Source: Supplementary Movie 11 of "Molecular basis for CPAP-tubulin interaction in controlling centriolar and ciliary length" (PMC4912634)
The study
The authors examine how human CPAP binds tubulin through its PN2-3 domain, and test what changes in this domain do to microtubules in vitro and to centrioles and cilia in cells and flies.

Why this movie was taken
It is one of a set of cell-free microtubule polymerization assays with purified proteins (buffer control, wild type, F375A, EE343RR). This one has the EE343RR mutant (glutamates 343 and 344 changed to arginine) of PN2-3EX, a CPAP fragment (aa 121-1060) with tubulin-binding, microtubule-binding and coiled-coil parts. The text gives 15 µM GTP-tubulin and, for the wild type, 1 µM fragment. Single-panel TIRF microscopy. Red: microtubules (the exact label is not given in the main text). Green: probably GFP-tagged fly EB1, used to trace the plus ends of growing microtubules. The yellow arrowhead was added by the authors; its target is not stated. 150 frames, recorded within 5 min after adding the protein; frame interval not stated. Scale bar 10 µm.

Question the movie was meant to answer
How do microtubules and their ends behave over time with this mutant fragment present?

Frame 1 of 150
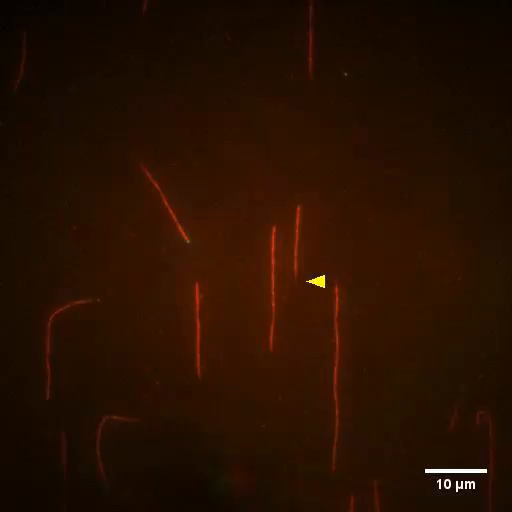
Purified αβ-tubulin cycles here between solution and polymer. GTP-tubulin adds mainly at the fast-growing plus end, and GTP hydrolysis leaves the lattice ready to shrink if growth falters. EB1, probably the second label, normally recognises the young lattice behind a growing plus end. From other work, CPAP's PN2-3 binds GTP-tubulin and covers the β-tubulin surface where the next subunit would dock. The EE343RR mutation is reported to expose that surface and weaken tubulin binding slightly, so that CPAP releases its cargo more readily, and centrioles and cilia become overlong. The experiment asks whether this fragment allows plus ends to elongate, or still holds tubulin back or blocks ends.

The microtubules are already well polymerized, roughly 12 to 30 µm long in the central field. Most lie parallel, probably aligned by flow when the chamber was loaded, and a few bend sharply, perhaps where part is held to the surface. One oblique microtubule carries a compact EB1-like spot at its tip, making it the best candidate for a growing plus end; a fainter spot sits near the tip of a bent one. The arrowhead lies beside the dim lower end of a short microtubule, probably the end to follow. A single frame cannot establish growth, shrinkage or pausing.

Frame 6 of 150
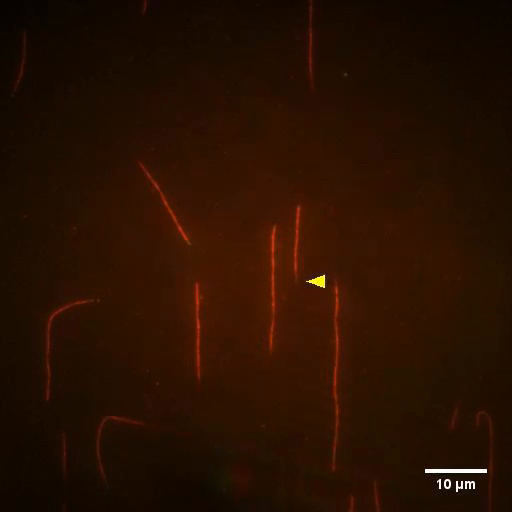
A few plus ends are adding tubulin slowly, so the EE343RR fragment has not brought polymerization to a halt. The oblique microtubule creeps forward by about 0.3 µm with its EB1-like spot still at the tip, which supports a slowly growing plus end. Its weaker spot in the latest frame may reflect a smaller GTP-like cap, or just fluctuating EB1 binding. At the edge of the field, a short curved microtubule advances by a similar amount behind an EB1-like tip signal.

The bright spot by the upper bent microtubule stays fixed while the arm's dimmer tip starts to close the gap behind it. That spot is therefore probably a particle stuck to the surface, not EB1 on the end, so a spot proves growth only if it moves with the tip.

The upper microtubule's lower end appears almost 2 µm longer within one or two frames, and the lower bent microtubule's free arm becomes faintly visible several micrometres farther out. Steps that abrupt fit loose polymer dipping into the TIRF layer better than assembly.

The end beside the arrowhead neither lengthens nor shortens clearly. It could be a minus end, a paused plus end or one held by the fragment. No end undergoes catastrophe.

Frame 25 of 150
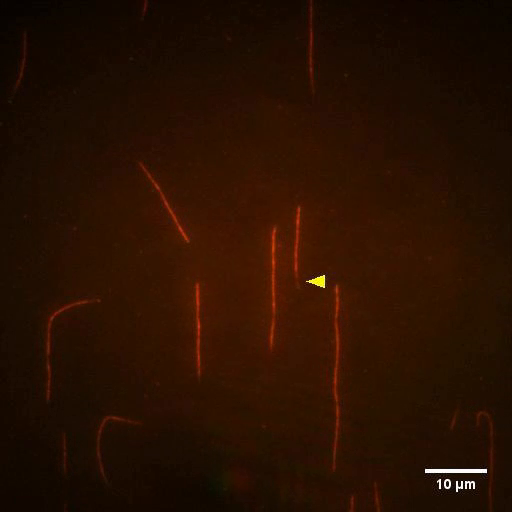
The microtubule beside the arrowhead now grows steadily: its dim lower end extends by about 1 µm. An EB1-like spot flashes repeatedly at the advancing tip, brightest late in the interval. This favours a growing plus end over the minus or blocked end considered earlier, and shows that tubulin can still add with EE343RR present, probably onto a small or fluctuating GTP-like cap.

In contrast, the oblique microtubule loses its tip spot and about 0.8 µm of lattice within roughly five frames, then rests at its bright body. Shortening this much faster than its growth is probably a brief catastrophe, confined to newer lattice. The upper end of the long microtubule just beyond the arrowhead also seems to lose a little over 0.5 µm of dim lattice at about the same time.

Away from the centre, growth is steadier. The curved microtubule at the field edge gains about 1 µm with an EB1-like spot riding at its tip, and the upper bent microtubule's arm extends by a similar amount to reach the fixed spot ahead of it.

The lower bent microtubule's free arm briefly appears about 8 µm longer, then short again within a frame. So large a reversal more likely reflects a loose arm moving in and out of the TIRF layer than growth and shrinkage.

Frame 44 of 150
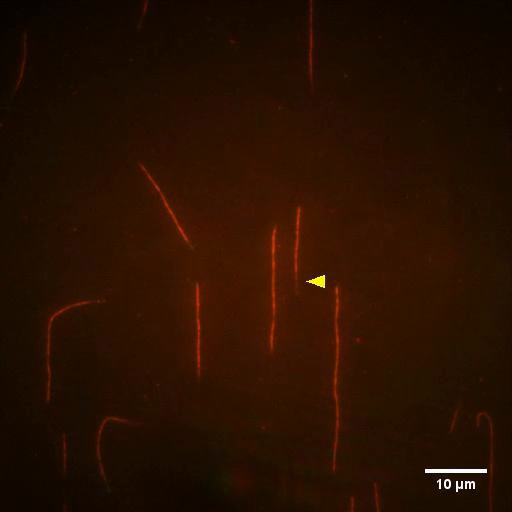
Many microtubules add tubulin at one end in this interval, so plus ends remain open to elongation with EE343RR present. The oblique microtubule recovers from its earlier retreat and extends by about 1.2 µm, while an EB1-like spot returns at its tip, brightens, travels with it, then fades. That suggests its stabilising GTP-like cap was rebuilt, although EB1 signal this variable is a poor measure of cap size.

The microtubule beside the arrowhead gains about another 1 µm through a thin, dim segment beyond its bright body. The bright part may be a densely labelled seed and the dim part newer lattice, but a tip lifted off the surface would look similar. Three outlying ends do much the same: the curved microtubule at the field edge and the lower bent microtubule's lower end each gain about 1 µm behind a moving EB1-like spot, and the upper bent arm grows past the fixed spot by about 0.7 µm. Their rates resemble the arrowed end's, about 0.04 to 0.06 µm per frame. Opposite ends of the oblique and arrowed microtubules barely move, consistent with slow minus ends.

The lower bent microtubule's arm again lengthens for a frame or two, supporting a loose arm entering and leaving the TIRF layer. No catastrophe is evident.

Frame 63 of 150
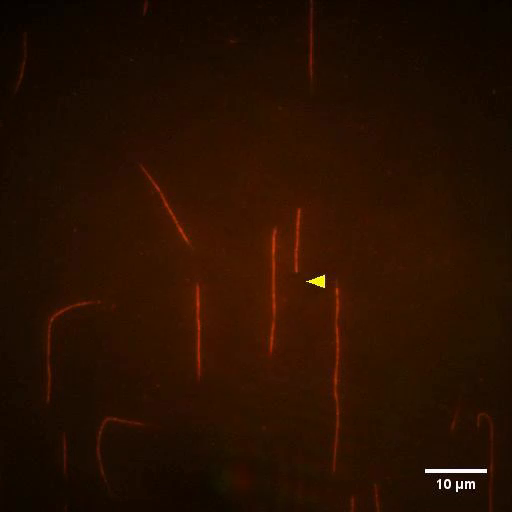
The microtubule beside the arrowhead has switched from slow growth to rapid shortening, the largest catastrophe so far. Its dim extension retreats over roughly 14 frames, losing about 3.5 to 4 µm, then stops at the end of the bright body, which stays blunt and still. Probably the GTP-like cap was lost, and GDP-tubulin peeled away until it reached a stabilised, densely labelled seed. Stopping at that boundary favours the seed-plus-new-lattice reading over a lifted tip. No EB1-like spot is clear at this end as it retreats, as expected when the cap is gone. EE343RR therefore allows both growth and disassembly, and it does not visibly rescue this end before the seed.

The long microtubule just beyond the arrowhead starts growing during the same frames: an EB1-like spot leaves the top of its bright body and advances by about 1 µm, trailing dim lattice. The oblique microtubule also gains another 0.5 µm or so, and the curved edge microtubule and the lower bent microtubule's lower end keep elongating by about 1 µm each. This catastrophe is thus local, not a general collapse of tubulin supply.

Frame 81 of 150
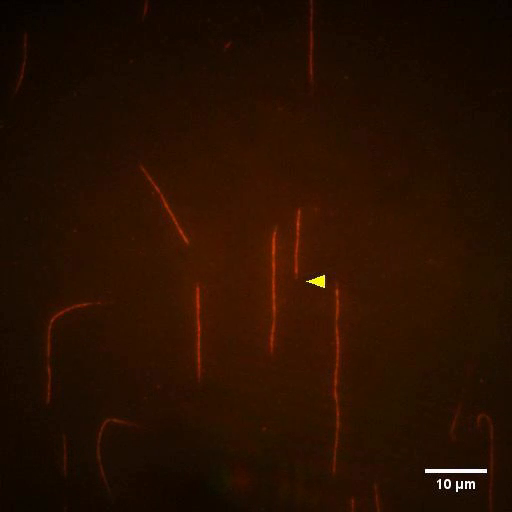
The microtubule beside the arrowhead has resumed growth after its catastrophe, completing one cycle of dynamic instability. From the blunt end where shrinkage stopped, it adds about 1 µm of dimmer polymer, gradually, with a small EB1-like spot at the tip that is clearest midway and faint later. Regrowth from that boundary strengthens the stable-seed reading: the seed probably survived as a template, and incoming GTP-tubulin rebuilt a cap. Growth is several times slower per frame than the earlier shrinkage, as expected when subunits add singly but an uncapped lattice peels apart. EE343RR therefore does not permanently block this plus end.

The oblique microtubule now has its own catastrophe. Over about ten frames it loses all its dim lattice, 1.5 to 2 µm, with no EB1-like spot at the tip, and halts at its bright body, where it stays. A steady retreat that ends at the same boundary as its earlier loss points to depolymerization down to a second stable seed rather than a tip leaving the TIRF layer.

The lower bent microtubule's lower end keeps growing by nearly 1 µm, and the curved edge microtubule grows on until its tip leaves the recorded field. The lower bent arm again flashes into view only briefly.

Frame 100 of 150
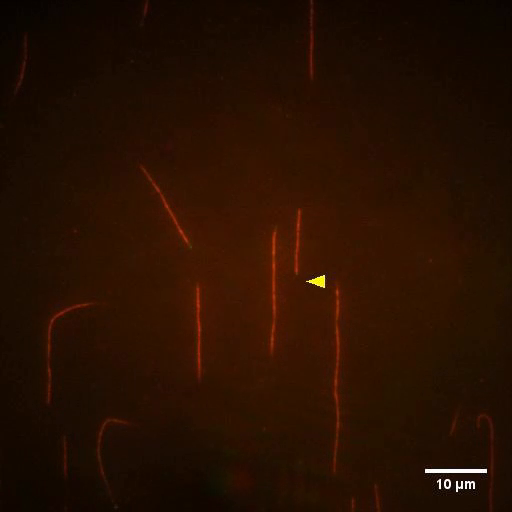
Two neighbouring plus ends now do opposite things, so each microtubule switches according to its own cap while sharing the same tubulin pool. The oblique microtubule sits still at first, then regains a bright EB1-like spot about halfway through and extends by roughly 0.5 µm, with the spot staying at the advancing tip. The spot returning together with growth suggests that GTP-tubulin has rebuilt a cap.

The microtubule beside the arrowhead holds its regrown length briefly, then loses the dim extension within about five frames, roughly 1.2 µm. It again stops near the end of its bright body; an EB1-like glow soon returns there and a little new lattice appears. This second loss at the same boundary strengthens the stable-seed reading. It also suggests that EE343RR permits regrowth without making the new lattice durable, although the buffer control is needed to attribute that to the fragment.

The lower bent microtubule's lower end reaches about 1 µm farther, with a bright spot moving at its tip, so it is a growing plus end that has not yet suffered a catastrophe. The fixed spot on the upper bent arm vanishes while the tip beyond it persists, as expected for a stuck particle rather than EB1 on an end.

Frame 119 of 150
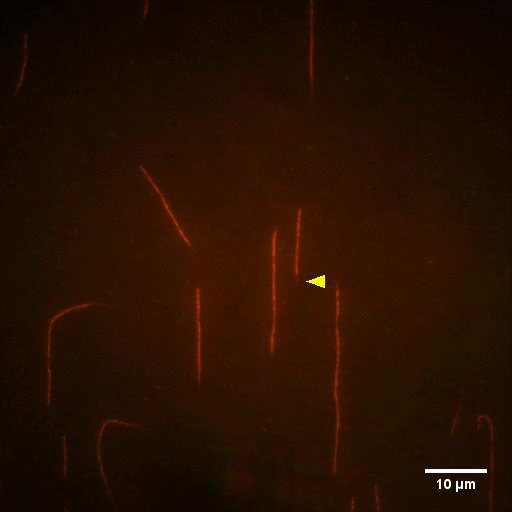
The microtubule beside the arrowhead is rebuilding after its second loss of lattice. It adds roughly 0.8 µm of dim polymer from the same boundary, slowly, and a faint EB1-like spot rides near the tip. This second regrowth supports a reusable stable seed and shows that EE343RR leaves its growing end open to tubulin.

The oblique microtubule keeps growing, by about 0.8 µm, at a steady pace. Its EB1-like spot moves with the dim tip but weakens by the end, so its cap may be thinning; it has not shortened.

The short microtubule below it shortens at its upper end instead. A faint extension there, 0.5 to 0.8 µm long, disappears abruptly early in the interval and does not return, leaving a blunt bright end. This is probably a small catastrophe of newer lattice, which would make the upper end its plus end, although a lifted tip could look similar. Its lower end only flickers.

The lower bent microtubule's lower end grows out of the recorded field with its EB1-like spot at the tip. The upper microtubule's faint tip and both bent arms lengthen and shorten reversibly, one by several micrometres, which fits loose polymer moving through the TIRF layer better than assembly.

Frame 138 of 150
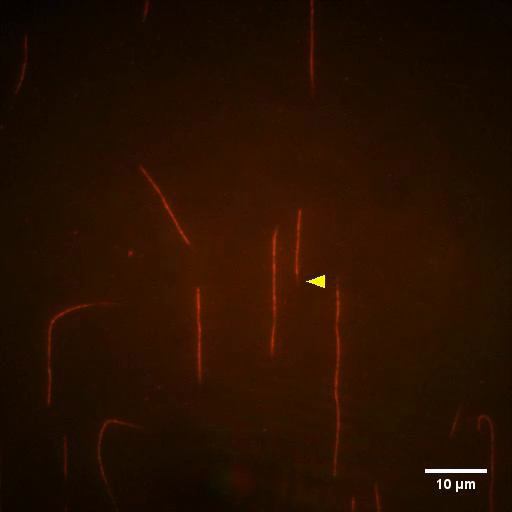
The microtubule beside the arrowhead remains in its second regrowth phase. Its dim, newer lattice creeps forward by roughly 0.8 µm beyond the bright, probably stabilised seed, at about the same pace as before. No repeat catastrophe follows, so tubulin addition still outpaces loss at this end with EE343RR present. The EB1-like signal is faint, so it says little about the cap.

The oblique microtubule slows. Its EB1-like spot has gone, and its dim extension stays roughly where it was, gaining a few tenths of a micrometre at most. Late in the interval the extension becomes hard to see, but some signal persists along it. This looks like a nearly paused plus end whose tip moves up and down in the TIRF layer, rather than another catastrophe. Losing the spot as growth slows fits a shorter GTP-like cap.

The two ends thus share one tubulin pool but grow at different rates, which again points to control at each end rather than tubulin running out. The upper bent arm swings in and out of view, and the other central ends barely change.

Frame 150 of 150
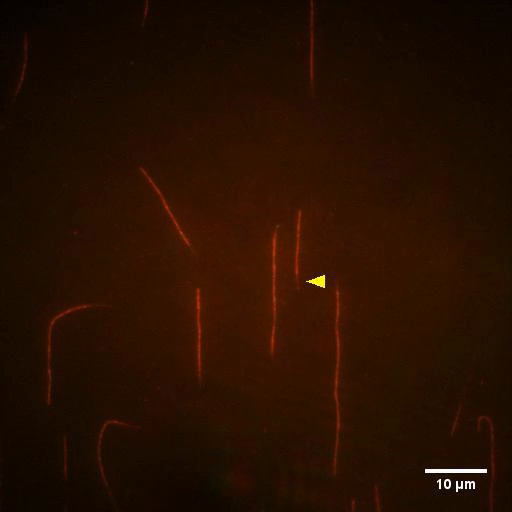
The microtubule beside the arrowhead finishes the movie adding tubulin, so EE343RR still permits elongation at the end of the recording. It gains about 0.5 µm of dim lattice beyond its bright, probable seed. An EB1-like spot flashes at its tip early on, supporting a GTP-like cap, and no third catastrophe occurs.

The oblique microtubule's dim extension reappears at nearly full length within a few frames. Reassembly at its usual pace could not do this, so the tip probably settled back into the TIRF layer and its lattice was never lost. The short microtubule below it looks longer at its lower end for two or three frames and then returns, again a loose tip rather than growth.

The long microtubule on the far side of the arrowed one ends with an EB1-like spot just beyond its upper end, at the tip of a short dim extension, so that is probably its plus end. The upper bent arm again dims and brightens, consistent with loose polymer.

Overall, growth is slow, interrupted at some ends and reversible, so this fragment neither seals all plus ends nor prevents disassembly. Whether it slows growth or promotes catastrophe requires the buffer and wild-type movies.

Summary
In this cell-free system, GTP-tubulin adds to microtubule ends, and an end that loses its GTP-like cap shrinks. With EE343RR present, several plus ends grew at about 0.04 to 0.06 µm per frame, mostly with an EB1-like spot at the tip. The microtubule beside the arrowhead gained about 2 µm of dim lattice by frame 44, then lost 3.5 to 4 µm in some 14 frames. It stopped at its bright body, probably a stable seed, regrew about 1 µm by frame 81, lost that near frame 90, and regrew through frame 150. The oblique microtubule lost 0.8 µm near frame 13 and 1.5 to 2 µm in frames 63 to 73, regrowing after each loss, and ended about 1 µm longer. Outlying ends grew more persistently: the lower bent microtubule's lower end and a curved microtubule at the field edge each added about 4 µm before leaving the field. No bright body was lost. The field drifts by about 0.8 µm in all, so slow changes near 0.5 µm are unreliable. Frame interval is unstated, so frame numbers stand in for times.

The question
Partly answered. With this fragment, plus ends remain able to add tubulin, lose their caps and start again; they are neither sealed nor fixed in growth. Shrinkage was about five times faster per frame than growth. Opposite ends mostly stay still, consistent with minus ends. This movie cannot show whether EE343RR slows growth, raises catastrophe frequency, or binds tubulin less tightly than wild type. In the buffer movie the arrowed end also grew in brief EB1-marked bursts, about 1 µm or less, so slow, interrupted growth is not unique to the mutant; one end per movie is too few to compare. In other work, different CPAP fragments slowed growth about fourfold and suppressed catastrophes (PMC11756378). The fragment here is unlabelled, so its location is unseen.

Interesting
1. Plus ends may point in opposite directions on the aligned microtubules. The long microtubules flanking the arrowed one carry EB1-like spots at their upper ends, whereas the arrowed one grows at its lower end. Flow may orient the filaments without selecting polarity. Fairly sure; polarity-marked seeds or a directional kinesin would test it.

2. Ends with similar growth rates had different fates. The lower bent and edge microtubules grew for some 70 to 80 frames without catastrophe, while the oblique and arrowed ones, in the brighter centre, collapsed twice each. Stronger illumination may damage labelled lattice, or fragment occupancy may differ between ends. Low confidence, few ends; lower the laser power or shift the field, and image labelled fragment.

3. The EB1-like signal flickers during growth and sometimes disappears while dim lattice persists. Slow assembly may leave a short cap, or the fragment may hinder EB1; limiting EB1, bleaching or a tip moving in the TIRF layer could do the same. Sure of the flicker, unsure of its cause. Titrate fragment and EB1, and compare comets at matched growth rates.

